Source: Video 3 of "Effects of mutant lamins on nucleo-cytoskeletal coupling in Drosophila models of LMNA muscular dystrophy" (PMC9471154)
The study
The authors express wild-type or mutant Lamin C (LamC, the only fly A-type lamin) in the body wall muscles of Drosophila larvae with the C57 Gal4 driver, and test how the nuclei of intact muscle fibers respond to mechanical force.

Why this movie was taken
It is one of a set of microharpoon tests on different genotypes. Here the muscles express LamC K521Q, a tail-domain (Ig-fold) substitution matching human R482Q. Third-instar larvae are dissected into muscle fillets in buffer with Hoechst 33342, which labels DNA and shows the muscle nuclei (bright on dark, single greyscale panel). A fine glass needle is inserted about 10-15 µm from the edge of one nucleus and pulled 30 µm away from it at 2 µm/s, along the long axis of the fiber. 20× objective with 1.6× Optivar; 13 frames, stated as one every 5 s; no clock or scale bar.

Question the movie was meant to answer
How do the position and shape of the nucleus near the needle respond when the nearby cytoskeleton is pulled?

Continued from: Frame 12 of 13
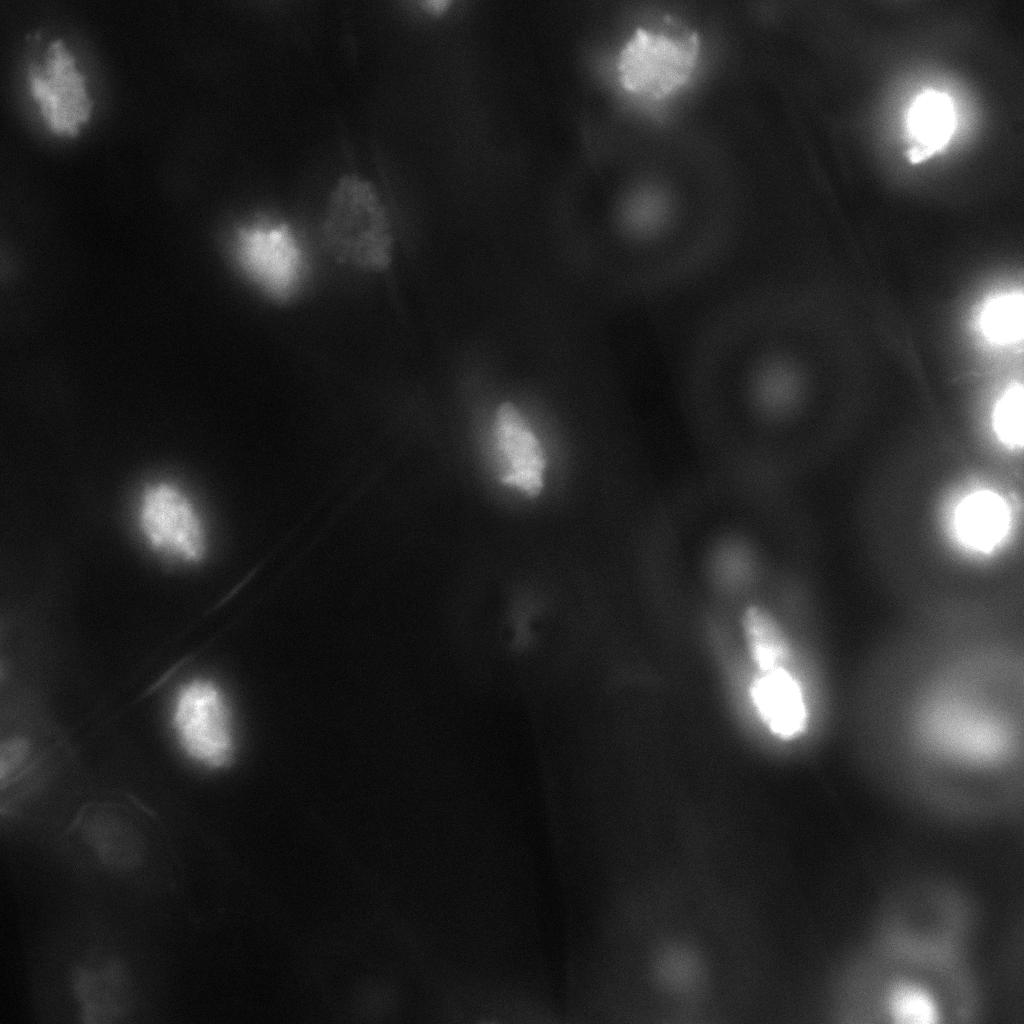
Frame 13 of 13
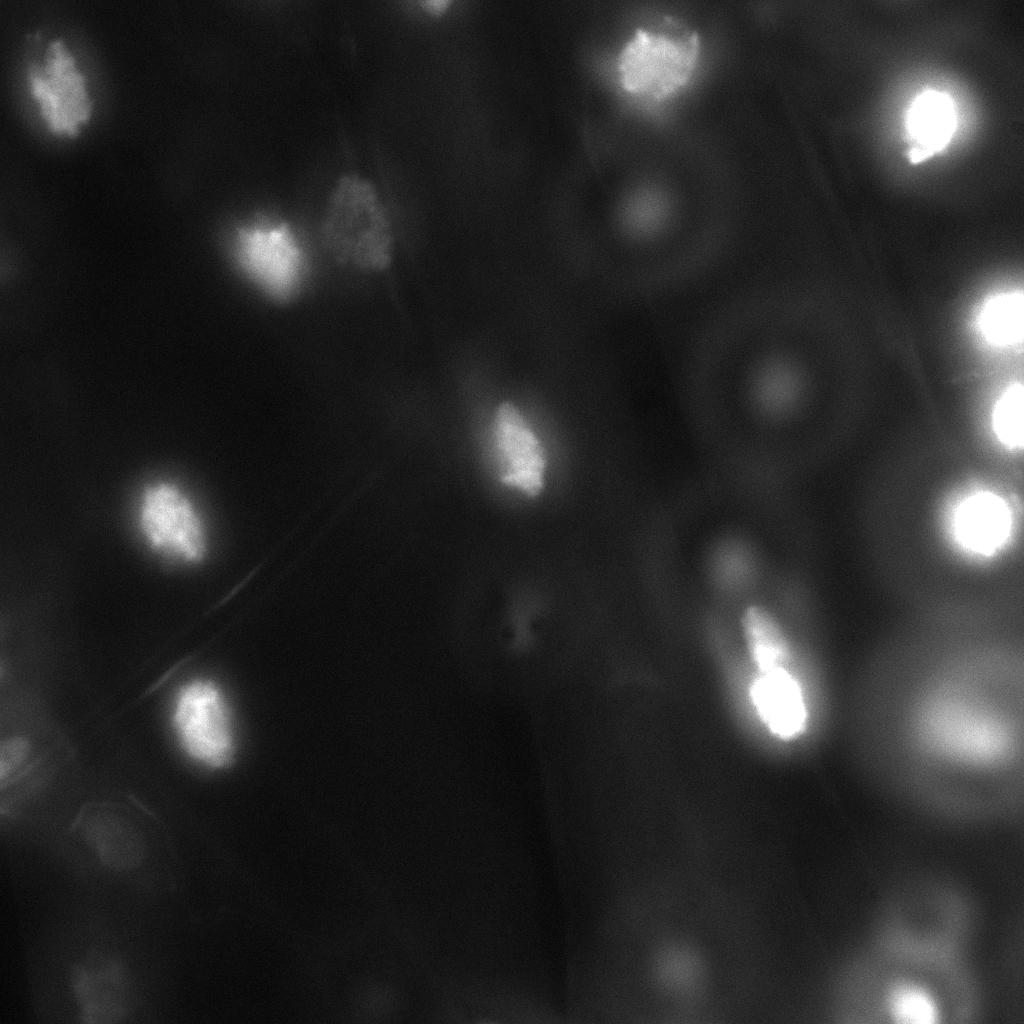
The muscle stays at rest in this last interval, about 15 s after the probable release, with the test nucleus and its sharp neighbors holding position, length and tilt. The faint patch near the needle's last track is still there, possibly a wound edge or folded tissue, with no sign of closing. The very bright outlying nucleus keeps creeping, unrelated to the needle.

A third still interval fits a fast elastic response that left the tissue stable, though slower relaxation beyond the movie cannot be excluded. The nucleus shows no sign of rupture or chromatin spilling out, and its uneven lower edge, which resembles its starting outline, neither recovers nor worsens.

Across the movie, this nucleus moved mostly sideways, together with its fiber edge, and ended about a third of its length from where it began. Along the pull it gained at most about 6% of its length, gave that back on release, and barely stretched. Weak force transfer explains this better than stiffness alone. In this study's wild-type LamC movie the nucleus was carried along the pull about ten times as far, so weaker coupling with K521Q is plausible, but repeated matched pulls are needed to exclude a difference in needle contact or local tearing.

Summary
Larval muscle is a syncytium whose nuclei sit in a network of myofibrils and cytoskeleton, with LINC complexes and the lamina known to pass force inward. Hoechst reports only the DNA, so coupling is read from nuclear motion and shape. The needle was in place from the start and still until about 5 s. It then travelled roughly one and a half nuclear lengths along the fiber, mostly between 10 and 25 s, and held until about 40 s. The test nucleus shifted about an eighth of its length sideways, together with the edge of its fiber, and only about 6% along the pull (about 1 µm of a 30 µm pull), keeping its length within about 2%. At about 45 s the needle streak vanished. The nucleus slipped back along the pull to slightly beyond its starting level, but moved further sideways in the same direction as during loading. It then stayed still to 60 s, displaced by about a third of its length. Most of the pull apparently dissipated between needle and nucleus.

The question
The movie answers this partly. Frames 1, 5 and 9 show the nucleus displaced modestly and barely stretched while the needle travelled far. Frames 9 and 11 show the small component along the pull recovering on release, while the sideways offset grew and persisted through frame 13. Some force therefore reached the nucleus, probably weakly. The fiber border moved sideways as far as the nucleus, and nuclei beyond it by roughly a quarter as much, so that component belongs to the tissue. In this study's wild-type LamC movie, the same needle travel carried the nucleus about 60% of its length along the pull, roughly ten times further than here, and most of that recovered on release. This contrast fits weaker nucleo-cytoskeletal coupling with K521Q. It compares single pulls, and unseen cytoskeleton and uncertain needle depth leave weak LINC coupling, local tearing and poor needle contact unseparated.

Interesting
1. The tissue moved sideways twice in the same direction, under load and at needle loss (frames 1, 5, 9 and 11). At needle loss, the nucleus in the Luciferase RNAi and LamC R564P movies makes a similar sideways step, so drag from a needle leaving along its shaft is the likeliest cause there. The large sideways shift during loading is unusual in the set and could reflect a fiber drawn in toward an off-axis needle. I am confident of the motion, less of the cause. Faster imaging with labelled Z-discs, plus withdrawing the needle without a pull, would test it.

2. A pale strand appeared beside the needle's tip during the pull, lasted through the hold and disappeared with the needle, leaving a short faint patch near its last track (frames 5, 9, 10 and 13). The strand may be stretched or gathered fiber edge and the patch a wound edge. The events are clear, the identities are guesses. A membrane and a sarcomere marker would decide.

3. A bright DNA spot toward the far end of the test nucleus faded at release, and the spur at its needle end, present before the pull but dimmed under load, sharpened again (frames 1, 9 and 10). That could be a small roll of the nucleus or a focus change, and is not good evidence of lasting lamina deformation. Z-stacks with labelled lamin before and after pulling would decide.

